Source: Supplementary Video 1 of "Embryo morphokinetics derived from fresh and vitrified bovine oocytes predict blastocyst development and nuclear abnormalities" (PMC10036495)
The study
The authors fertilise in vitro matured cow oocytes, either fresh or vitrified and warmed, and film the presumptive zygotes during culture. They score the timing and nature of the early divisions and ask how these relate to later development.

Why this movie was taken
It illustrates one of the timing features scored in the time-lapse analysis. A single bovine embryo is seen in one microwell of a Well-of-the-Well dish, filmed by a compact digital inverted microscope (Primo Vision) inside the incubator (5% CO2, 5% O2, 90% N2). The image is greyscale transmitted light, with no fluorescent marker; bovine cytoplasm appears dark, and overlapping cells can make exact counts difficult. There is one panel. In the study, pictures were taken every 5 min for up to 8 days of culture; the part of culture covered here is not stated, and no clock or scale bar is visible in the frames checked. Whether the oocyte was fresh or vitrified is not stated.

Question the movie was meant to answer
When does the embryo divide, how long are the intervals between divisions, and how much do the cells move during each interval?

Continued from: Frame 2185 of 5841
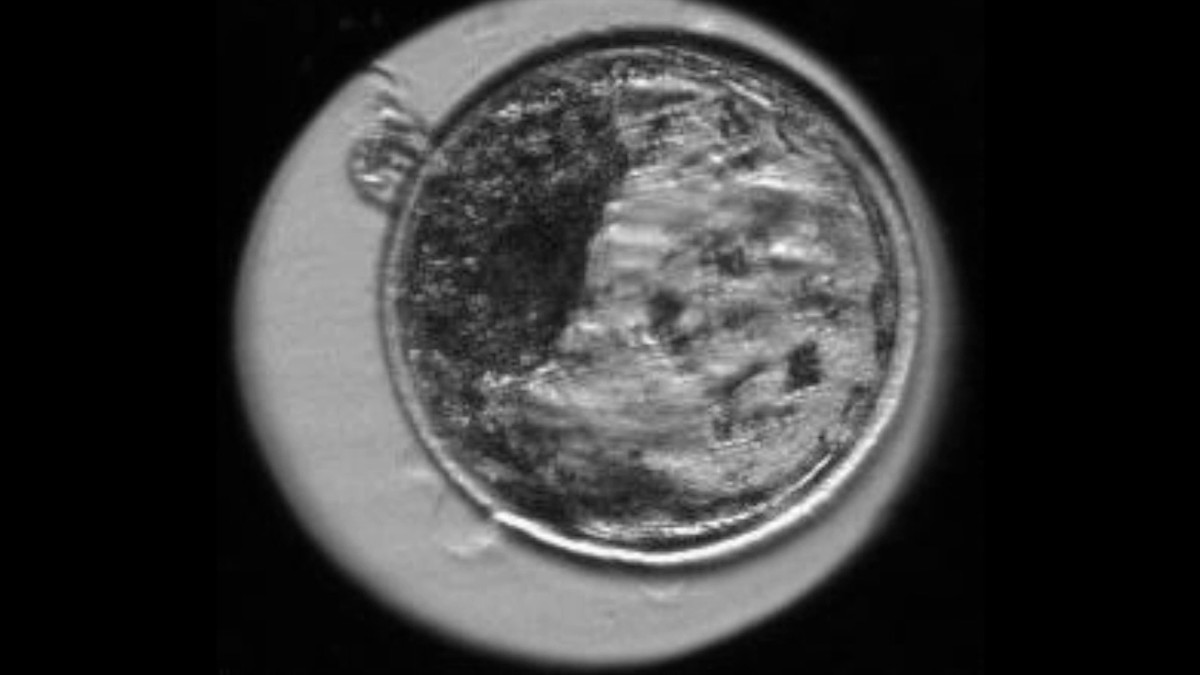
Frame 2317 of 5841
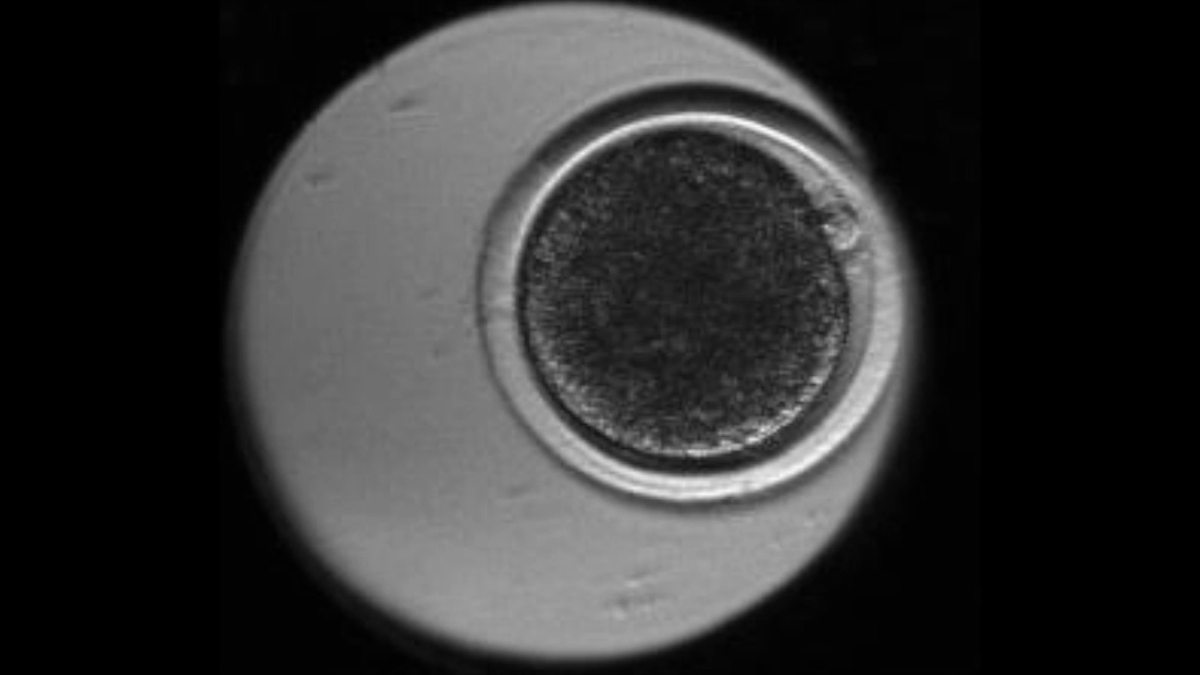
A second embryo now begins its own record: this is a new presumptive zygote, not the blastocyst collapsing. Whether the first embryo went on to hatch stays unresolved. The new zygote remains one undivided cell, its lipid droplets spread almost evenly through the dark cytoplasm, without the broad clear crescent seen in the first zygote.

A small granular body lies between the cell and an intact, thick zona, most likely a polar body. One alone would not prove fertilisation, because the first is shed during oocyte maturation; sperm entry triggers release of the second. The cell rounds slightly toward this body, which looks smaller by the end, perhaps from pressing, rotation or fragmentation. No furrow forms, and the droplets hide any pronuclei.

The title says this embryo arrests after its third division without a lag-phase. That outcome is still to come, and nothing here yet predicts it. If it holds, it would allow comparison with the first embryo's long pause around genome activation.

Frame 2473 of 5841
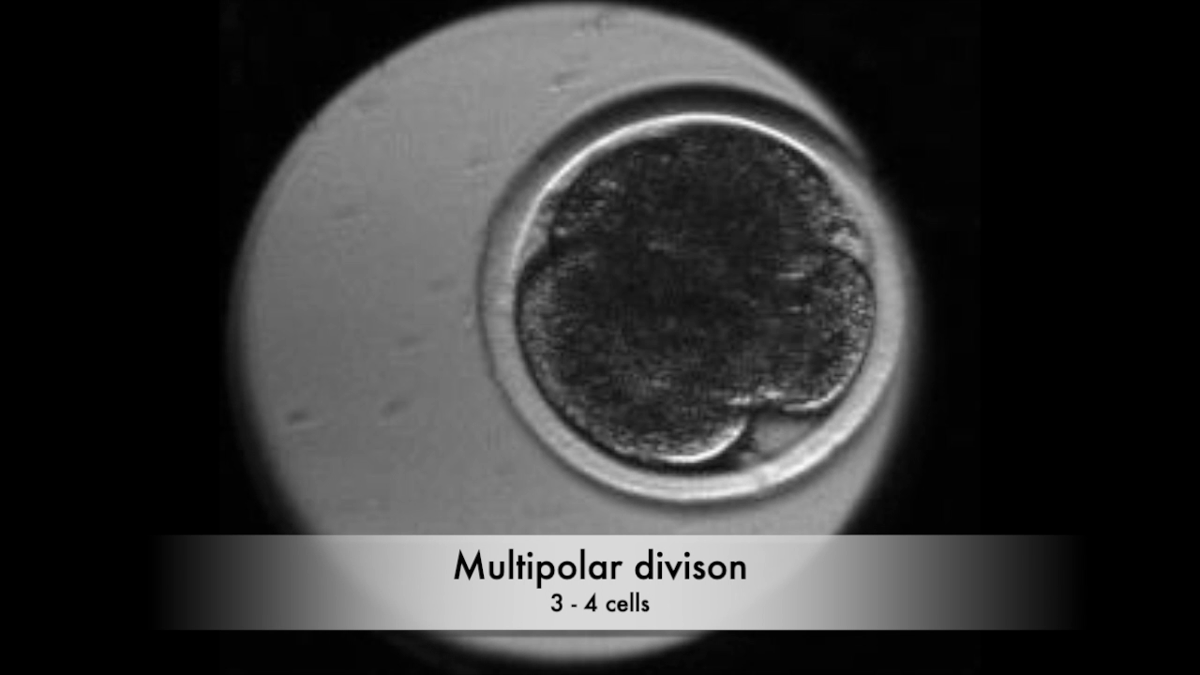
The new zygote has gone straight from one cell to at least three, without the lasting two-cell stage seen in the first embryo. It stayed round for about the first third of the interval. A deep cleft then cut in from one side as the cytoplasm spread across most of the perivitelline space, and within about thirty frames clefts separated three rounded lobes, the one on the flank smaller. The captioned fourth cell could be hidden.

Once formed, the lobes kept nearly the same positions, so the fast event was cleavage itself. The one-sided cleft came first, so two cleavages in quick succession, or asynchronous furrows, remain possible.

The caption scores multipolar division, which the study uses for direct cleavage to three or more cells, whatever the spindle. In bovine zygotes, single-cell genotyping links it mainly to polyspermy, with extra paternal spindles, tripolar spindles or separate parental spindles as routes (PMC9528162). Cattle inherit centrioles from the sperm, yet each parental genome can still build its own spindle (PMC8563290), so extra centrioles are not the only explanation. None of this is visible here. Whole parental genomes can end up in different blastomeres, and fewer such embryos reach blastocyst (PMC9528162), which could contribute to the arrest announced in the title. The presumed polar body probably lies in one cleft, where pale granules remain.

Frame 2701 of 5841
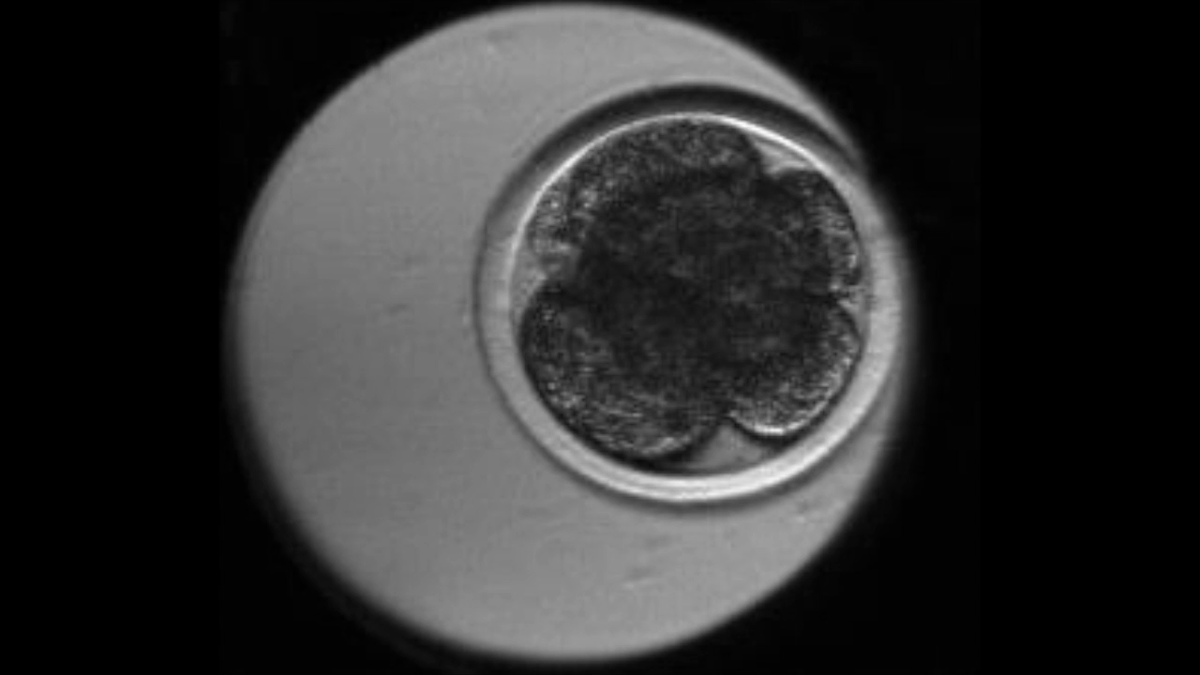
The embryo has gone through another round of cleavage, and its blastomeres are now settling into new positions. The three lobes first kept their neighbours while the cleft between two of them narrowed. The whole mass then briefly smoothed and spread against the zona, before one side drew back, new clefts appeared and one flank was divided into two lobes. Four lobes now stand clear at the rim. The captioned 5–8 cells are plausible if others lie in the dark centre, but I cannot confirm a fifth.

The caption's "third division" seems to follow cell number: if the multipolar event was a single cleavage, this is only the second round. The pause before it fits one slow cell cycle, lasting about 215 frames against about 150 for the first embryo's two-cell interval. Cleavage can continue on maternal products even with abnormal chromosome sets, so further division does not show that the genome is sound.

Since the new lobes formed, they have moved little, mainly deepening their clefts, with no sign of compaction. This quiet period is still too short to tell a lag from the announced arrest.

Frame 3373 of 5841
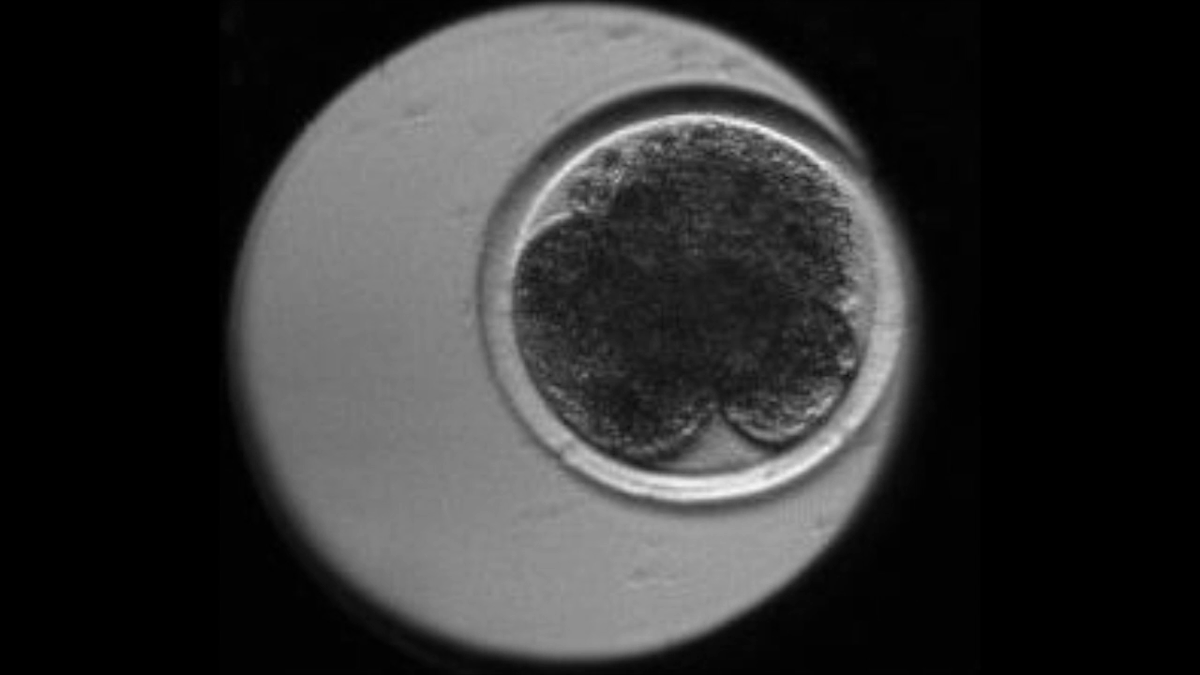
The embryo has stopped dividing: no new cleft persists through this long stretch, and its cells show more rearrangement than multiplication. Early on, the cleft between two neighbouring lobes closed, leaving one broad mass beside two distinct lobes. Those cells may have pressed together or overlapped, but an incomplete furrow could also have regressed, which would leave a binucleate cell. A pale granular body came into view in the opposite cleft, probably a fragment or small blastomere, and later became partly covered.

The cells are still active at first: one lobe developed pale patches, then a clear rim, before droplets refilled it. Late on, the broad mass spread quickly against the zona, its margin became ragged, and then almost nothing moved. The cytoplasm's fine texture now changes only about half as much between frames as before the last division, so this embryo is becoming inert, perhaps losing energy supply or cytoskeletal activity. The remaining deep clefts argue against compaction, and I see no collapse suggesting lysis.

If playback is uniform, about 770 frames have passed since the last division, already longer than the first embryo's lag of roughly 645, without resumed cleavage. Failed genome activation or chromosome errors could explain it, but neither is visible, and delayed division remains possible.

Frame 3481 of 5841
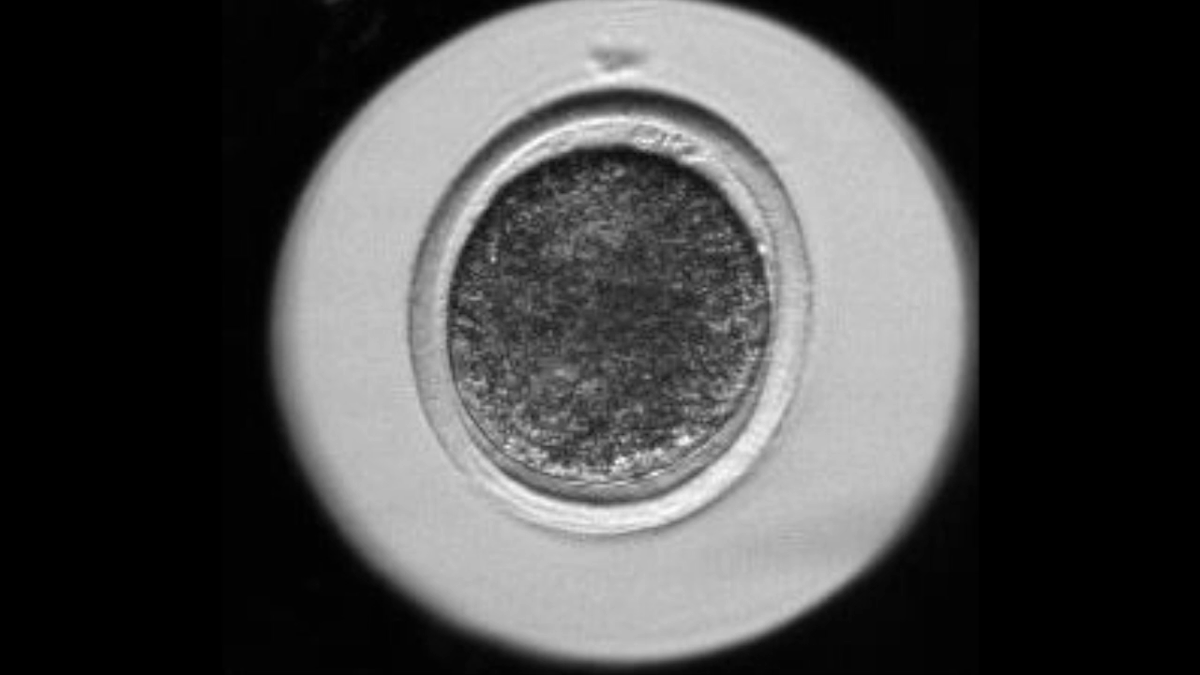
The film has moved to a third embryo, a new presumptive zygote still in its first cell cycle; the previous record ended without resumed cleavage, which supports the announced arrest but not its cause. This cell stays round, with no furrow. Its lipid droplets are slowly redistributed: the fairly even cytoplasm becomes patchier, with paler areas inside and a lighter peripheral zone along one side. Cytoskeletal transport before first mitosis probably drives this, although rotation or focus could contribute. The droplets still hide any pronuclei.

On the opposite side, a row of small granular bodies lies in a wide perivitelline space and becomes less distinct. They could include polar bodies, but there look to be too many for polar bodies alone, so some are probably fragments.

The title says this embryo shows a lag-phase and divides beyond its fifth division, yet never reaches blastocyst. If so, a lag would not guarantee later compaction and cavitation; nothing visible yet foretells that failure.

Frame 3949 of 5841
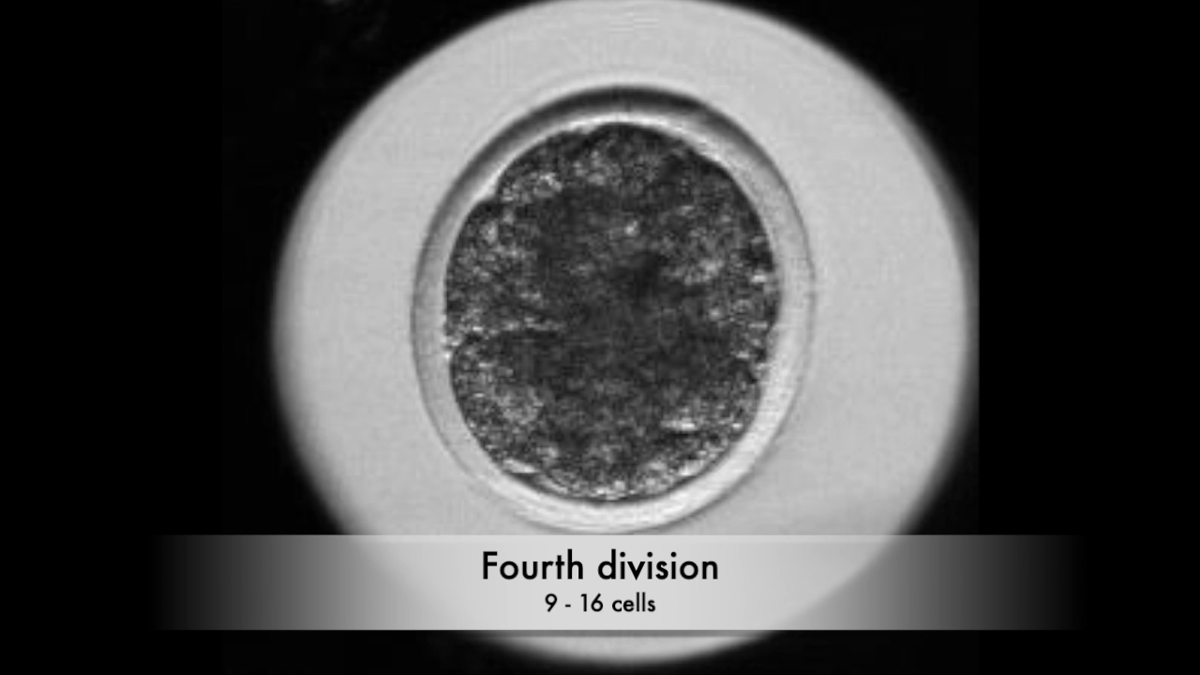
The third embryo has gone from one cell through three rounds of cleavage, starting with an abnormal one. While still a single cell its surface crinkled into small scallops, then smoothed again within about twenty frames. This fits the captioned membrane ruffling, which the authors define as movement of the egg membrane before the first division; transient waves of cortical actomyosin contraction probably drive it. A cleft then cut in from one side, and the cortex bulged into broad, organelle-poor swellings while lipid droplets withdrew inward. Uneven cortical tension, or membrane locally detached from its cortex, could produce these; they subsided and droplets refilled the margins. At least three unequal lobes followed, consistent with the captioned multipolar division. As in the second embryo, abnormal spindles are plausible but hidden, and chromosome missegregation could compromise later development.

After the next division the blastomeres held nearly the same places, then gave way to about seven or eight smaller rim lobes, with more probably hidden. These have since flattened together, but remaining notches argue against full compaction.

The three cleavages came about 150 and then 100 frames apart, close to the first embryo's 150 and 120, which suggests the multipolar event used only one cell cycle. If so, the announced lag may come now, at a higher cell number.

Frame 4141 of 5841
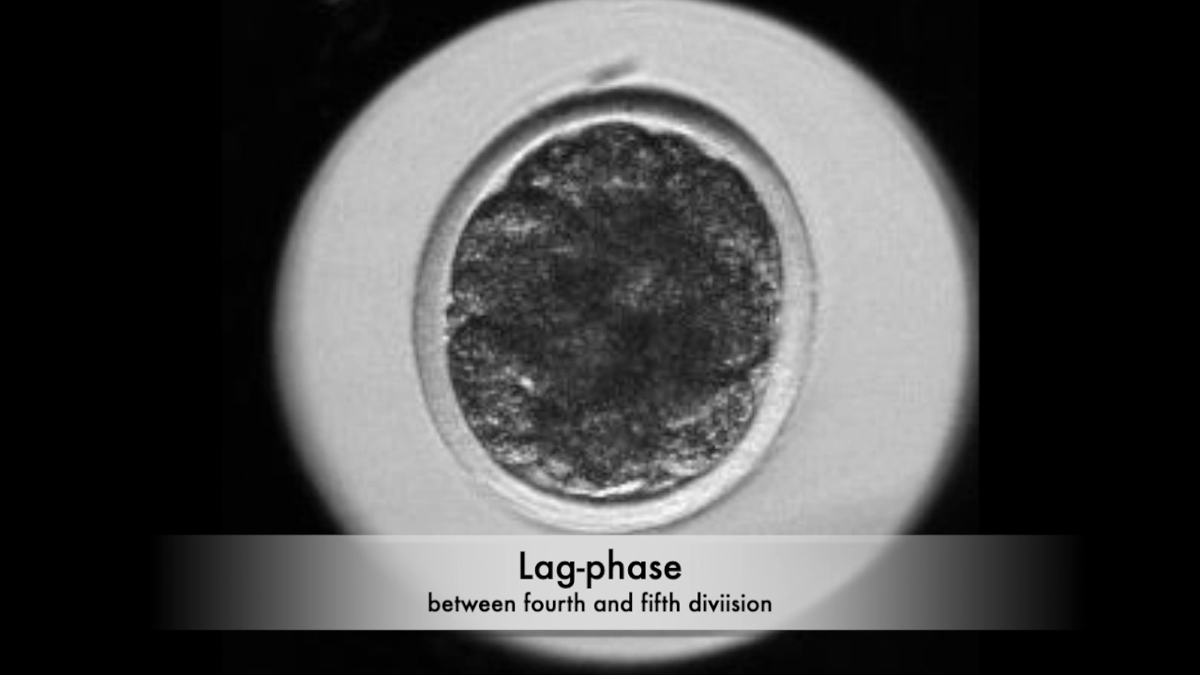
The embryo has settled into a quiet interphase, the captioned lag between the fourth and fifth divisions. Its blastomeres mostly keep their neighbours, and the notches on one flank stay in place. Their margins nevertheless become more rounded: a cleft on the opposite flank deepens, outlining a broad lobe, and late on the far end becomes scalloped into small lobes. The earlier flattening was therefore not the start of stable compaction. The scalloping could be cells rounding up before mitosis or a first asynchronous division, but I cannot follow a furrow to completion. A pale central patch appears and fades, probably as droplets or overlying cells shift.

If the multipolar event used one cell cycle, this lag falls in the fourth cycle, as in the first embryo, but with more cells. That would fit genome activation tracking elapsed cycles or time rather than cell number, although transcription is not visible and two rapid early cleavages remain possible.

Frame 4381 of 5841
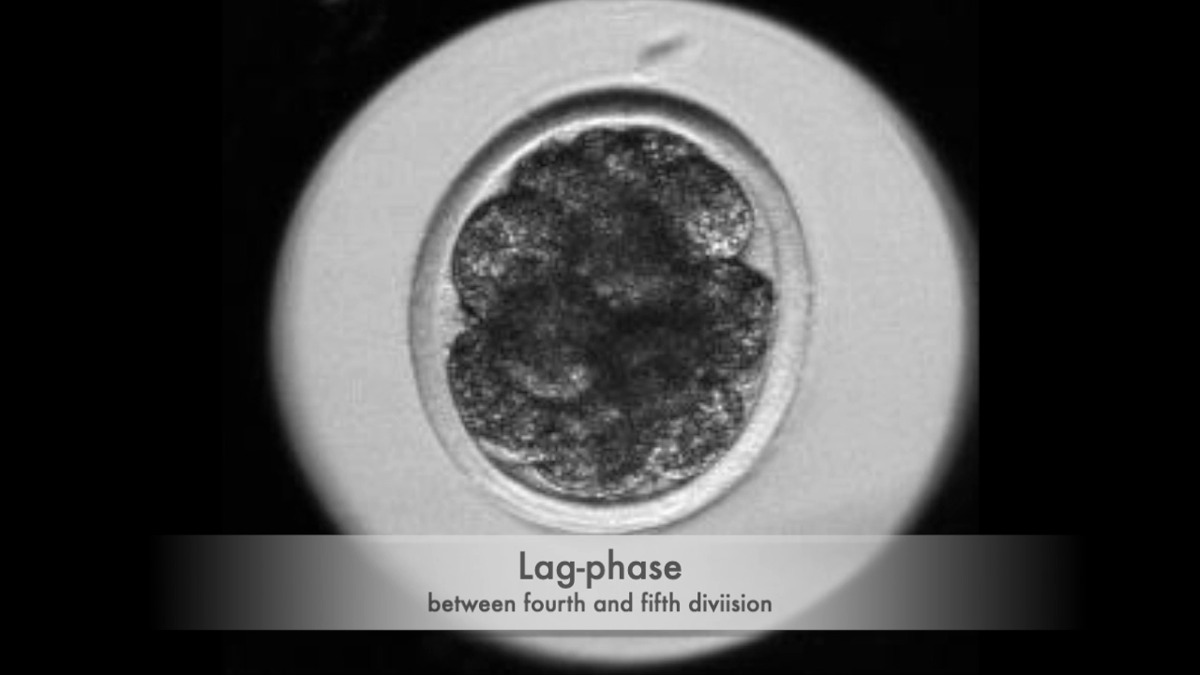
The embryo stays in its long fourth-to-fifth-division pause, but the blastomeres are loosening from one another and rounding up, so the lag is not motionless. The mass first smoothed against the zona, so the scalloping I suggested might precede mitosis subsided without a lasting division. One flank then reorganised quickly: a deep cleft set off a pale, rounded lobe from its darker neighbour. This could be one asynchronous division, or cells losing contact and sliding apart; I cannot follow a furrow.

The new arrangement then largely held. The pale lobe's organelle-poor edge beside the cleft refilled with droplets, probably through cytoskeletal transport. Late on, a lobe on the opposite flank rounded out and a curved border appeared inside the mass, perhaps an overlapping blastomere. Rounding can reflect rising cortical tension before mitosis, so the fifth division may be near.

If playback is uniform, this pause is approaching the first embryo's lag in length. The deepening clefts rule out stable compaction so far.

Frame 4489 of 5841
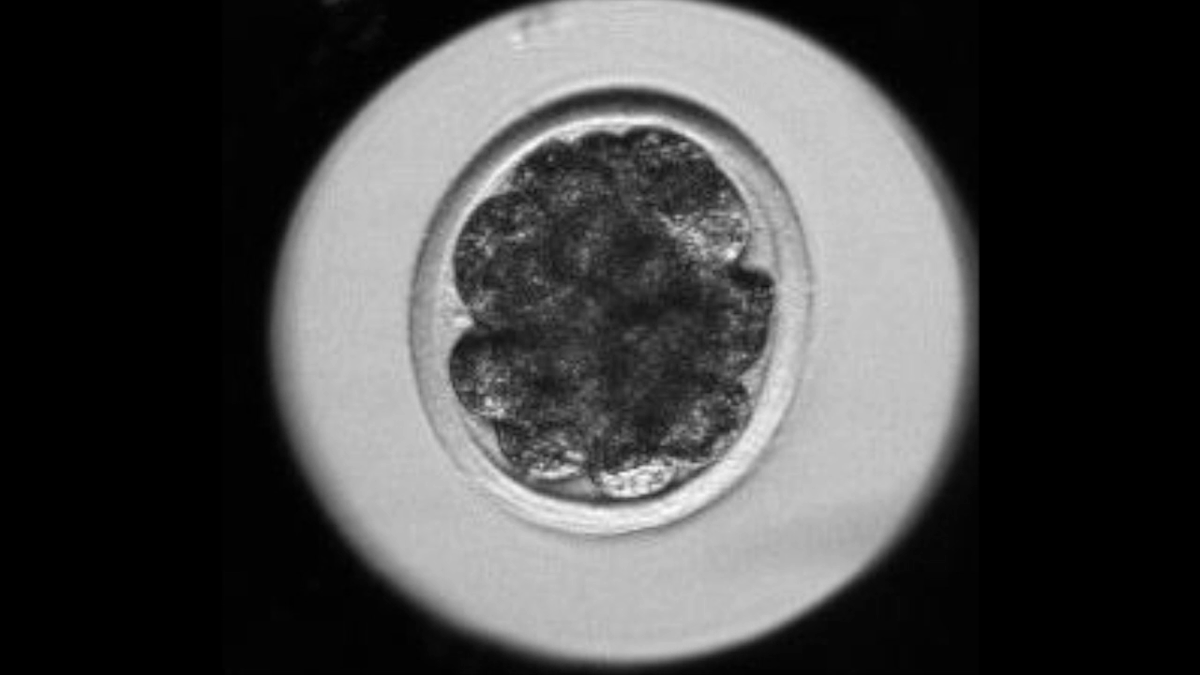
The embryo has ended its long pause and begun another round of cleavage, probably asynchronously, since lobes appear at one end while much of the opposite end keeps its outline. The broad lobe on one flank first became notched, then quickly gave way to smaller lobes separated by clefts that persisted and rounded out. This supports the earlier guess that blastomere rounding preceded mitosis, although cells surfacing from the dark centre could contribute. The curved internal border faded as neighbours rearranged, fitting an overlapping cell that divided or moved.

Since then the new lobes have largely held their places. Several at that end now have bright, droplet-poor margins, probably from organelles being redistributed after division. About eight or nine lobes show at the rim; the captioned count above 16 is plausible but uncountable.

If playback is uniform, the lag was roughly as long as the first embryo's. Resumed cleavage shows the cell-cycle machinery still works, but not that the chromosomes are normal. Deep clefts show compaction has not taken hold.

